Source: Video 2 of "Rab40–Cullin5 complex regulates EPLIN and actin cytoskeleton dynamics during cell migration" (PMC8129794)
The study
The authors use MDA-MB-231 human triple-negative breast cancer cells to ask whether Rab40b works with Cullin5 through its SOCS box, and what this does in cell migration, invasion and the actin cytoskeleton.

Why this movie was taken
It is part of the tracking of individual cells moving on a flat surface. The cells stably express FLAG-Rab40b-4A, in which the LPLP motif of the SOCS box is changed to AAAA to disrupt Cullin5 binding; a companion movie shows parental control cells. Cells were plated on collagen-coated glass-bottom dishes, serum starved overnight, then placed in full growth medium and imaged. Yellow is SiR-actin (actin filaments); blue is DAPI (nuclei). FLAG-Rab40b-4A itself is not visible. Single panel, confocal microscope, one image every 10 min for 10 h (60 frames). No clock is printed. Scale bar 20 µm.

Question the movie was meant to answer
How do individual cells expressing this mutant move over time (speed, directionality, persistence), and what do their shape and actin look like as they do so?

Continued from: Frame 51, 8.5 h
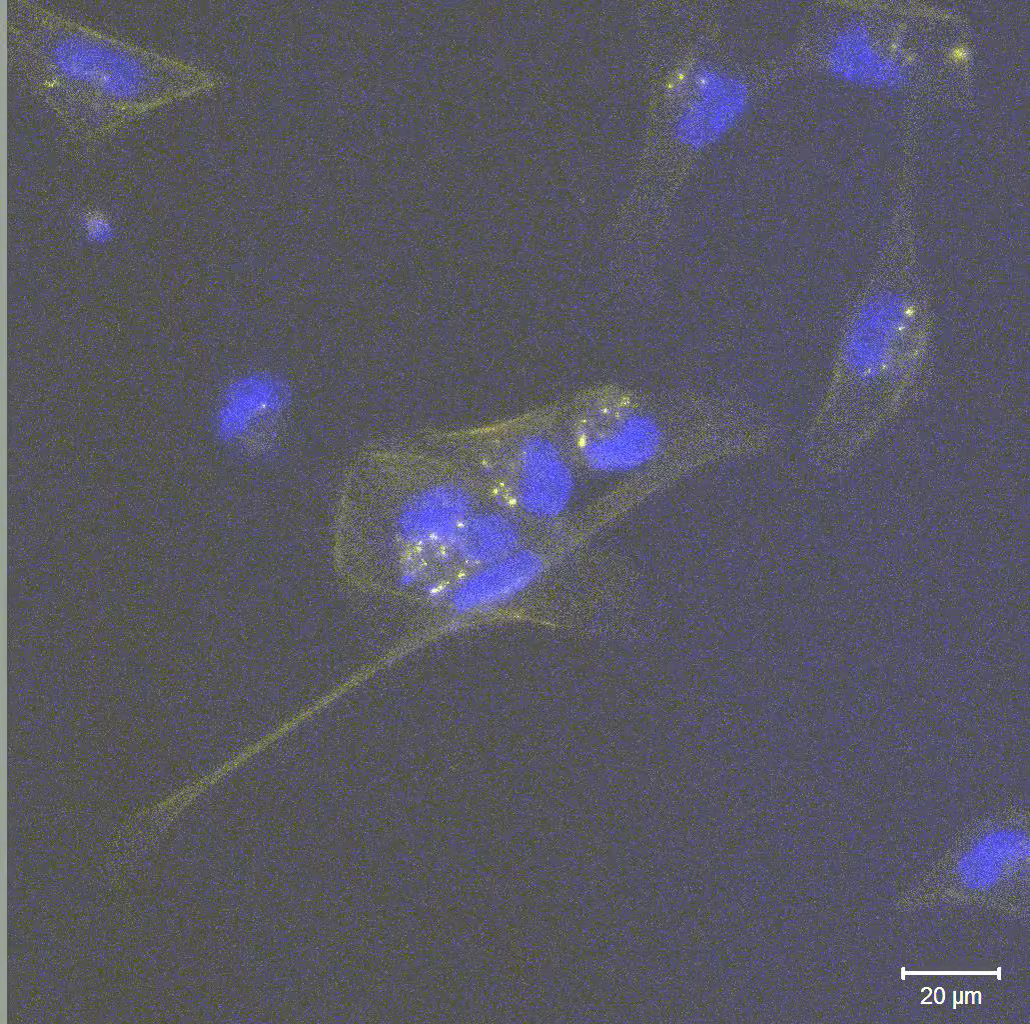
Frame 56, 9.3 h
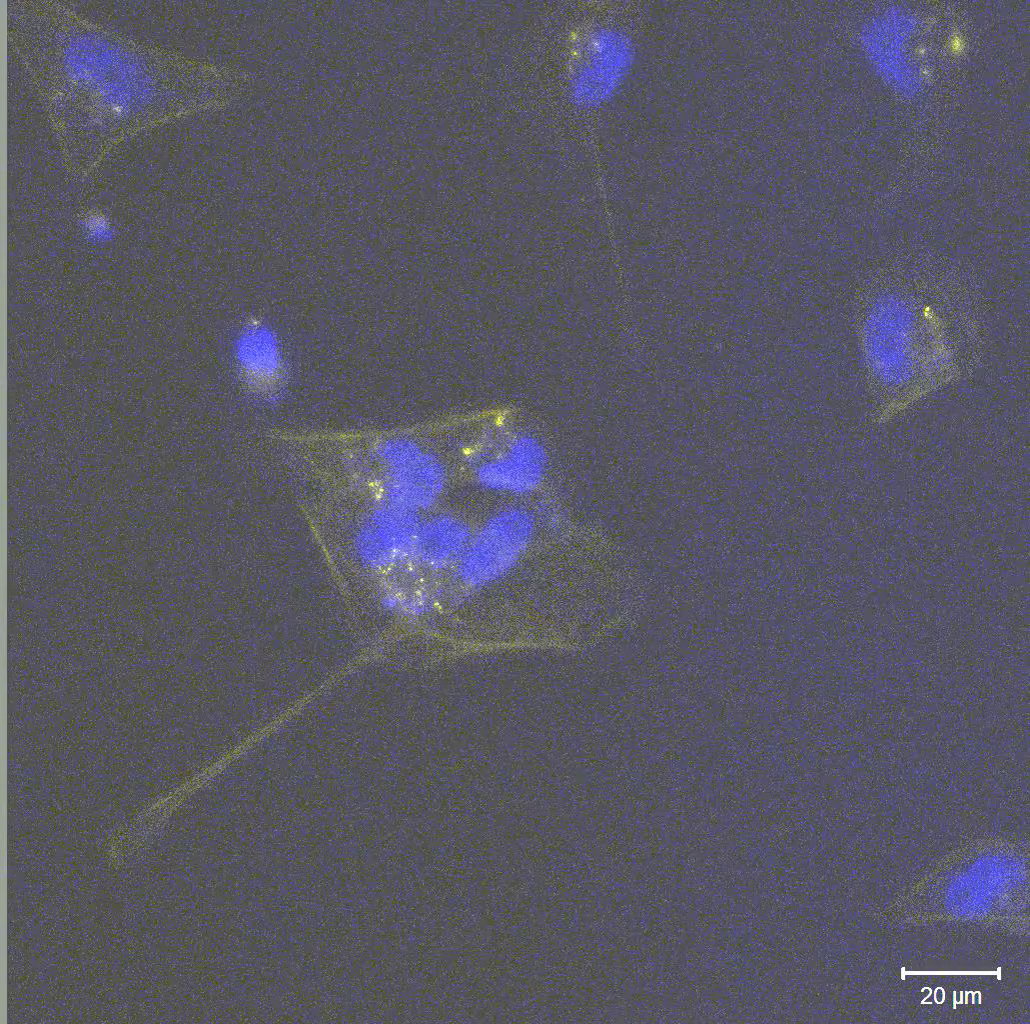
The cluster reverses its pull and compacts. The large cell's cable-lined arc disassembles by 8.8 h and gives way to a veil, which is drawn into a corner between two straight cables by 9.2 h, suggesting new adhesions under load, though the corner may belong to the large cell or to the inner cell of the close pair. The large cell's nuclei move about 10 µm that way. The paired nuclei go farther, about 22 and 27 µm, mostly after 9.0 h, as the opposite process collapses, so new traction and lost anchorage probably act together.

The spindle cell's regained heading therefore did not last: that process retracts, a broad cable-edged veil spreads from its flank, and the tail tip stays anchored.

The file's leader travels about 24 µm while its tail thins to a thread, showing slow rear release. The strand behind the rear cell disappears by 9.0 h. That cell's nucleus slips toward the cluster, then returns as a veil opens opposite a contracting, cabled edge.

The kite cell completes its collapse. Its nucleus shrinks to about 65 µm², less than half its 8.1 h area, and a compact cap of SiR-actin gathers at one side with no veil. This is probably detachment with nuclear condensation, perhaps cell death, and no dividing chromosomes are seen.

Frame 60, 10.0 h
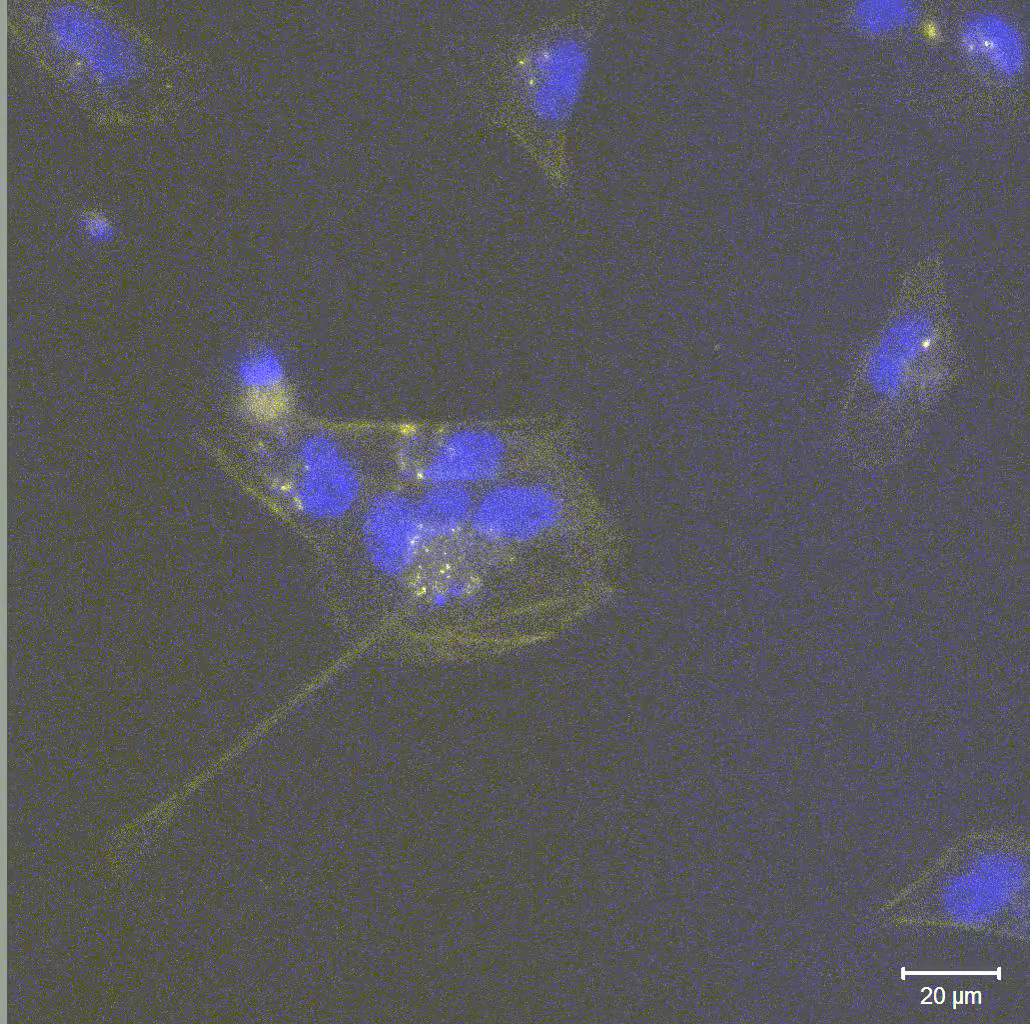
The cluster spreads in opposing directions again, so its compaction at 9.3 h did not lead to shared travel. In the paired cell next to the collapsed kite cell, a straight flank cable fades by 9.5 h and a veil opens, probably as falling tension lets branched actin push outward. Its nucleus then follows by about 17 µm, and by 9.8 h a new cable edges the extension, while the large cell's nuclei barely move. Its partner follows by about 10 µm, while the neighbouring nucleus turns crosswise and shifts the other way. The spindle cell's tail tip never releases.

The kite cell stays collapsed. Its actin cap brightens while SiR-actin is dim elsewhere, consistent with shrinking cytoplasm, and the advancing cluster reaches it.

The file's leader, by contrast, frees its rear: the thread broadens, then shortens by roughly 30 µm after 9.7 h, while its nucleus advances about 9 µm overall. The former rear cell loses its edge cable and tapers at both ends, with little travel.

Overall, protrusion is frequent but headings rarely last. Only comparison with parental cells can tie that to lost Cullin5 binding.

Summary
These cells move by alternating two actin states: thin veils, probably branched actin, that push outward, and cabled edges, probably contractile bundles, that pull against collagen adhesions. At 0.0 h thick cables bound most cells. After serum returned, veils opened within 0.5 h, often at changing sites. A chain-end cell broke free by 1.0 h and left the field. The large cell stretched, lost its bridge at about 2.7 h, then released its distal anchor and rejoined by 3.9 h. The spindle cell's nucleus advanced along one axis from 4.2 to 5.9 h, but its tail stayed fixed. The upper single cell joined the cluster between 5.1 and 5.4 h, forming a close pair with one of its cells. Three cluster cells left as a file and broke their last bridge at 5.4-5.6 h; after 7.5 h the file split. From 6.4 to 10.0 h the remaining cluster reversed its pull repeatedly. The kite cell collapsed after 8.3 h.

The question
The movie answers partly. Movement is bursty and varies between cells, with 10-min nuclear jumps of about 8-16 µm between pauses. The lowest cell flips its protrusion repeatedly and ends only about 30 µm from its start. The kite cell reverses by 3.4 h and then nearly stops. Persistence is still possible: the file's leader covers about 60 µm from 6.4 to 10.0 h. Shapes alternate between cable-edged polygons, veiled fans and long tails (0.0, 4.6, 6.4 h). The companion parental field gives a first comparison. Nuclei move at similar speed (about 14 µm/h here in eight tracks, 15 µm/h in seven parental tracks), while net-to-path distance over 3 h is lower here (about 0.6 against 0.8). The ranges overlap, there is one field each, and contacts in this crowded field confound directionality, so a loss of persistence is suggested, not shown. Most parental cells look thin and cable-poor at 0 h, but two carry bright bundles and display scaling differs. SiR-actin brightness falls by roughly half in both movies, so the overall fading of cables here is not a mutant effect; bleaching, probe loss or a shared serum response could cause it. Other work describes Rab40b-Cullin5 acting on EPLIN and Rap2 to alter stress fibres and leading-edge actin (PMC9070665); neither is visible here.

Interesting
First, the spindle cell's tail tip stays within about 3 µm from 4.6 to 10.0 h while its nucleus advances, then swings. Adhesion turnover may fail there, mechanically limiting steering. I am confident of the anchoring, but not of its cause or link to the mutant. The parental field also has a long process, but its tip keeps advancing. Paxillin imaging and laser cutting of the tail, in both lines, would test it.

Second, the kite cell's nucleus shrinks from about 145-155 µm² to 65 µm² between 8.1 and 9.3 h while its actin gathers into a bright cap. I am confident of the collapse, less so that it is dying rather than detaching. The cause could be phototoxicity, poor adhesion or chance; a caspase reporter and unilluminated fields would test it.

Third, small DAPI bodies lie beside the large cell's nuclei at 4.6, 6.4 and 10.0 h. They could be micronuclei in a multinucleate cell whose size hinders travel, or labelled debris; confidence is moderate to low. Lamin and membrane staining, plus tracking by nuclear number, would test this.

